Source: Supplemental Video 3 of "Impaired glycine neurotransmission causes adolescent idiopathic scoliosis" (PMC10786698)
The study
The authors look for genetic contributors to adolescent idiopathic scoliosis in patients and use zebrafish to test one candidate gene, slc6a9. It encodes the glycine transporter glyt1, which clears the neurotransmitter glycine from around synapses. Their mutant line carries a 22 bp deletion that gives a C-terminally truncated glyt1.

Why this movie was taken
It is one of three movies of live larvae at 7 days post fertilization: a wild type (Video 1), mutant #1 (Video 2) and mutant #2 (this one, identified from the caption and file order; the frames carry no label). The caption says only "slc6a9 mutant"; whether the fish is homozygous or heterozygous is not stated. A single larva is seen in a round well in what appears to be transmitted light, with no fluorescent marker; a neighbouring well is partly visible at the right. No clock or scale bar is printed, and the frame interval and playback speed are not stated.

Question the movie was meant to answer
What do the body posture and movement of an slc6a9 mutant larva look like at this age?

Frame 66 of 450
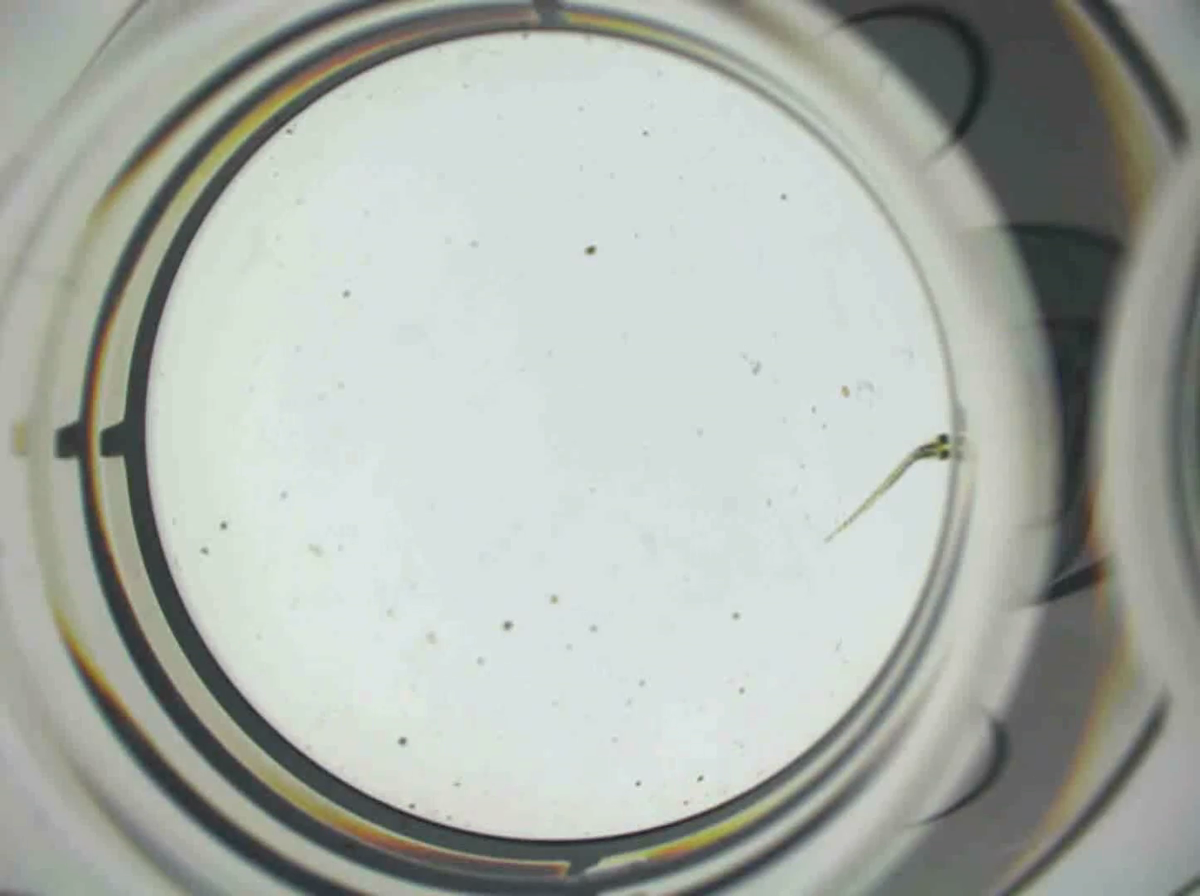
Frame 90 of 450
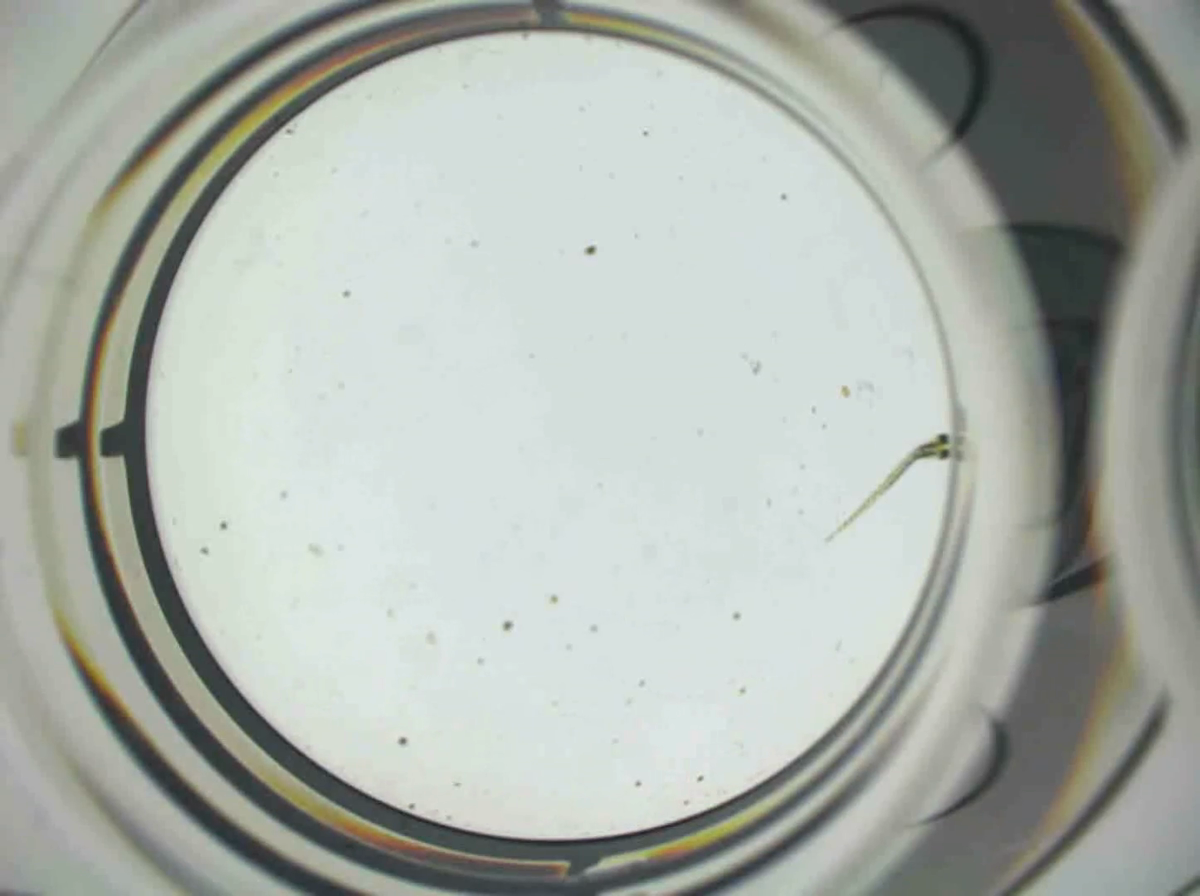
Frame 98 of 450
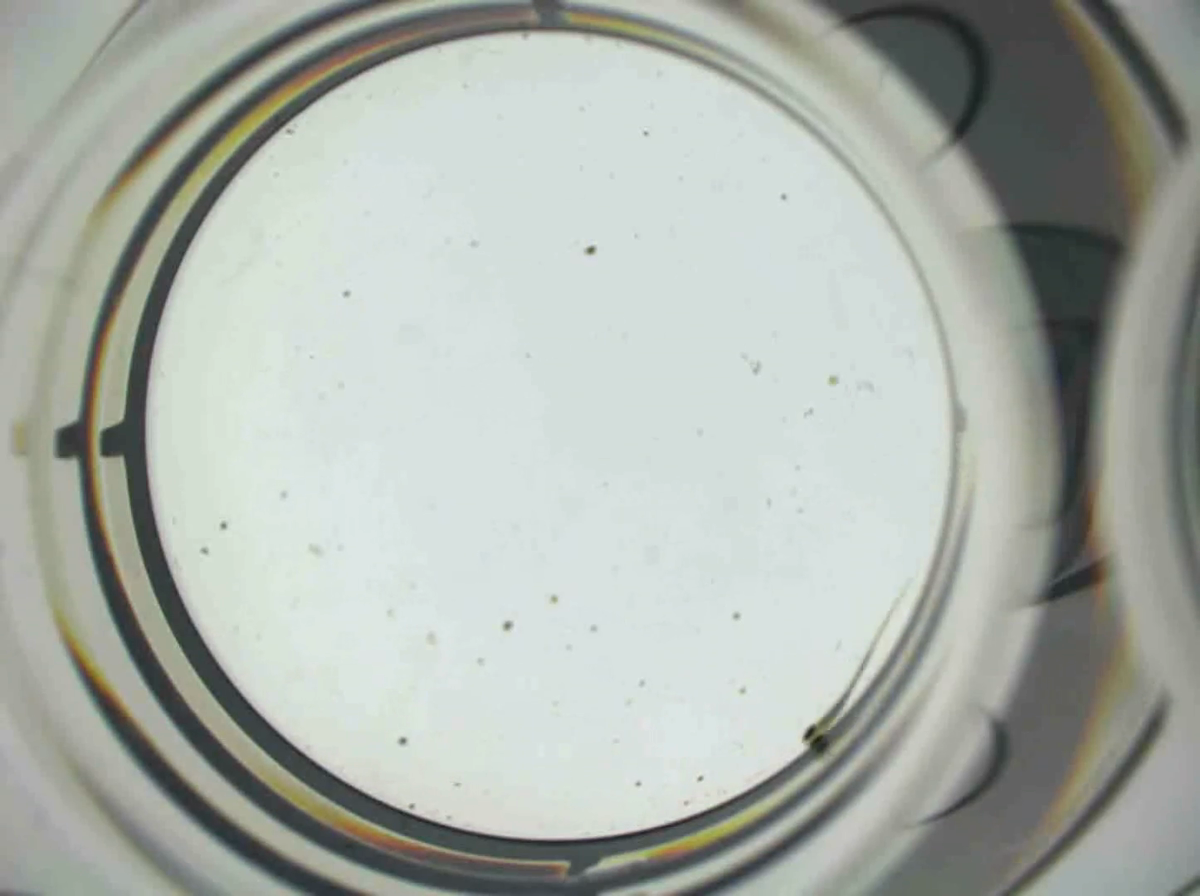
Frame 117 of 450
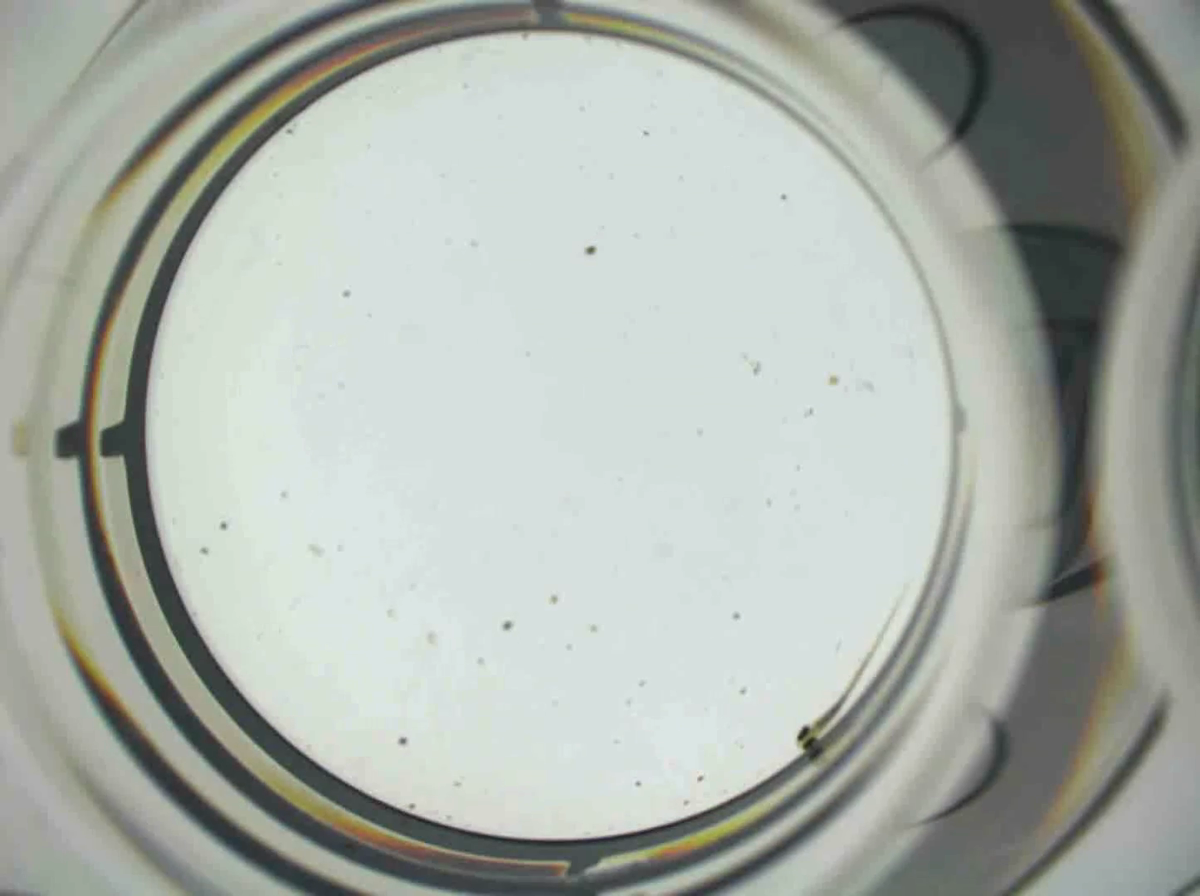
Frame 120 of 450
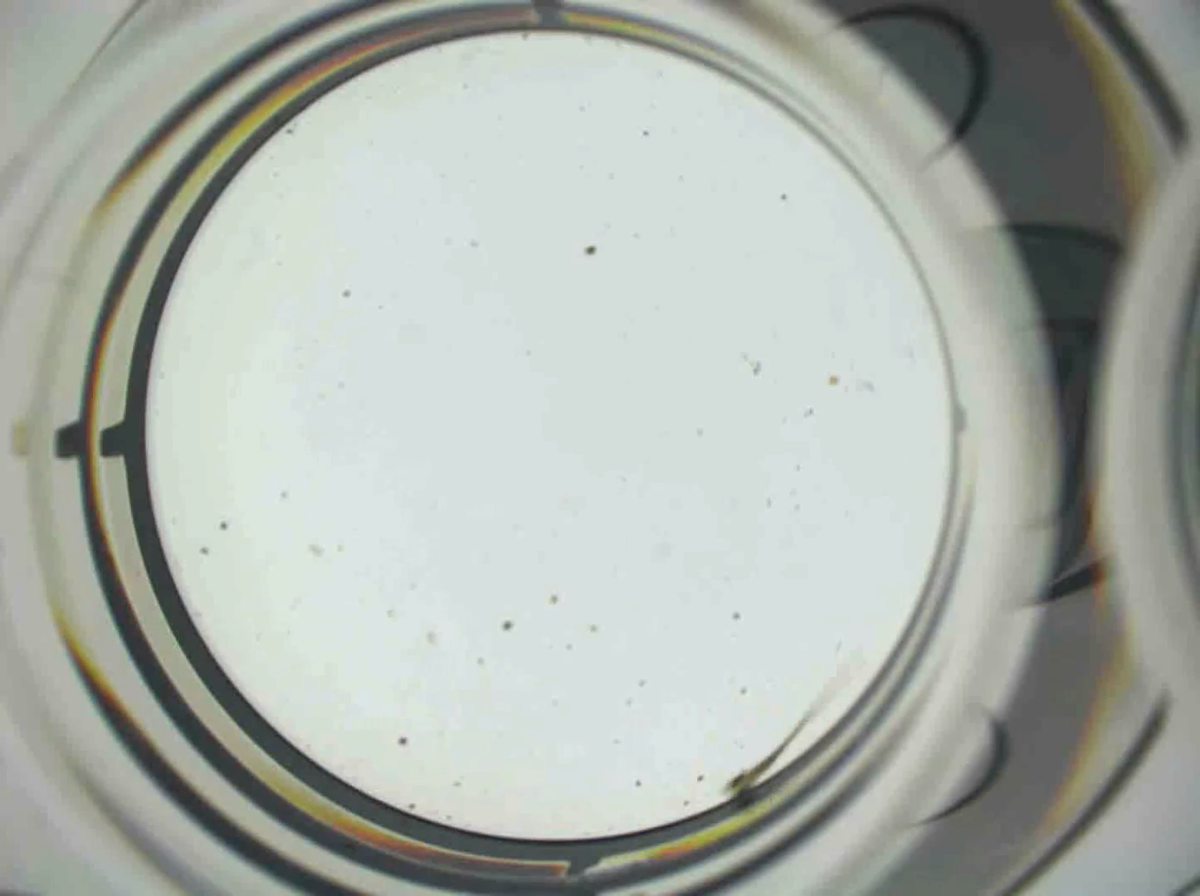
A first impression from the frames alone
The resting bend stays on one body side after two reversals of wall side. Seen: in every rest where the side can be judged, the head turns toward the same body side (clockwise from tail to head in the image), while the tail stays nearly straight. The wall is on the concave side in the first rest, on the convex side between the reversals, and on the concave side again after 291. The body is straight at 5, 33, 245 and 399, so the curve is not fixed. Inference: a lateralized state intrinsic to the larva is more likely than wall contact. Candidates are uneven glycinergic inhibition, unequal slow-muscle tone, a vestibular offset or ordinary handedness. My notes record that the sibling mutant movie shows a bend on the opposite side. If so, the side may be set at random in each animal while the tendency to bend is shared. That would be notable for a scoliosis gene, since a reversible postural asymmetry could precede skeletal curvature.

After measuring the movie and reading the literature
Mutant larva re-bends to the same side
In one young zebrafish with a faulty glycine transporter, the body straightens around swims but curls back toward the same side in all six rests, even though the dish wall changes sides; the one other mutant filmed curls to the opposite side.

What cannot be tested comes first. The larva never rests away from a wall, the wild type hardly rests, and a second measure based on the eyes failed to confirm the bend. The claim below rests on the body midline and on what the eye sees in the crops.

The larva does not have a stiff curve. It swims straight or following the wall, stops, and over roughly ten to twenty frames the head swings to one side at the anterior trunk while the tail stays nearly straight. In six of six rests the final bend is to the same image side, about 15 to 27 degrees. One rest starts straight (398-411) and then bends to 19 degrees.

Could the wall do it? A body lying along this wall would curve about 17 degrees. In the three rests with the wall on the left this predicts the sign seen, and only the 27-degree bend at 183-236 clearly exceeds it. In the three with the wall on the right, all three bends go against it. Contact alone therefore fails for this fish.

The only other mutant filmed holds the opposite side in 96% of 363 still frames, none strongly reversed, but it opposes wall conformity only in about the first 165 frames and weakens later. The wild type's 29 near-still frames bend about 11 degrees to the same side as the main mutant, within what its wall explains, so they are neither support nor a control.

Seen, then: one stable side per animal in two of two mutants, within one short movie each. Untested: why. Unequal spinal drive fits the paper's loss of left-right alternation and its strychnine rescue, but nothing was recorded in these fish. A vestibular or roll offset remains open, since normal larvae bend slowly at the same place when tilted and some roll is visible.

Much is already claimed. The paper says unbalanced muscle activity bends the body "most of time" and cites these movies. Its plots of the angle that I saw carry no side; I could not open every supplementary figure. A related scoliosis mutant, epha4a, favours one turning side. What is left as new is small: constancy of side within two animals and opposite sides between them. Whether side is random, absent in resting wild types or predictive of later curvature needs many signed recordings away from walls.

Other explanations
1. Wall contact or conformity (0.1 as sole cause). For: every rest of the main larva is at the wall, head about 3-15 px away; the three wall-left rests have the sign conformity predicts; wild type shows about 11 deg with the wall on its left. Against: 3 of 3 wall-right rests have the opposite sign; the bend at 183-236 deepens to 27 deg as the head leaves the wall; in mutant #1, 23 deg with the head 32 px off the wall at 386-451.
2. Vestibular righting or chronic roll offset (0.3). Normal larvae tilted in roll bend near the swim bladder toward the ear-up side (PMC10006170). For: same site, slow onset, visible roll in both mutants. Against: the published bend is slight and fades as the fish rights itself; here it grows and persists. Eye-area asymmetry changes sign between rests while the bend does not, but wall shading confounds this. Not excluded.
3. Ordinary handedness (0.1). Normal larvae have stable turning bias (PMC8685292), but in dark turning, not resting posture; the paper's wild types are 0 of 88 curved.
4. Fixed structural curve: does not fit the straight rest at 398-411 or the opposite bends while swimming.
5. Dorsoventral flexion seen through roll (within the 0.1 "other"): can change angles; hard to fit to 183-236, where both eyes look symmetric.

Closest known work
Nearest: PMC10786698 (the source; opened): same curvature, same movies, same one-sided explanation. Left as new: only that the side stays the same across rests within each of two larvae and is opposite between them.
PMC12263152 (opened passages): epha4a scoliosis mutants at 8 dpf favour turning to one side, with unequal left/right activation, before later scoliosis. Differs: another gene, turns rather than resting posture.
PMC10006170 (opened passages): roll-evoked slow body bend near the swim bladder in normal larvae. Differs: a transient reflex.
PMC5606998 (opened passages): trapping one otolith deflects the tail to one side; shows unequal vestibular drive could do this.
PMC7862283 (opened passages): glyt1-/- larvae at 5 dpf have normal bouts and longer dwell times; no resting bend in the passages read.
PMC4925712 (opened passages): review of shocked/glyt1; no lateralized rest posture in the passages read.
PMC8685292 (opened passages): stable, non-heritable turning bias in normal larvae.

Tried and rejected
Eye-line angle as an independent check of the bend: it disagreed with the midline in frames 399-411, at frame 37 and in most of mutant #1, so it does not confirm the result.
Eye areas as a roll gauge: confounded by wall shading.
Wild-type rests as a negative control: 29 frames, near the wall, same sign as the main mutant.
First background for mutant #1 produced no result; replaced with an upper-percentile background.
No clock, so durations are in frames.
The last literature search returned no direct match by title.

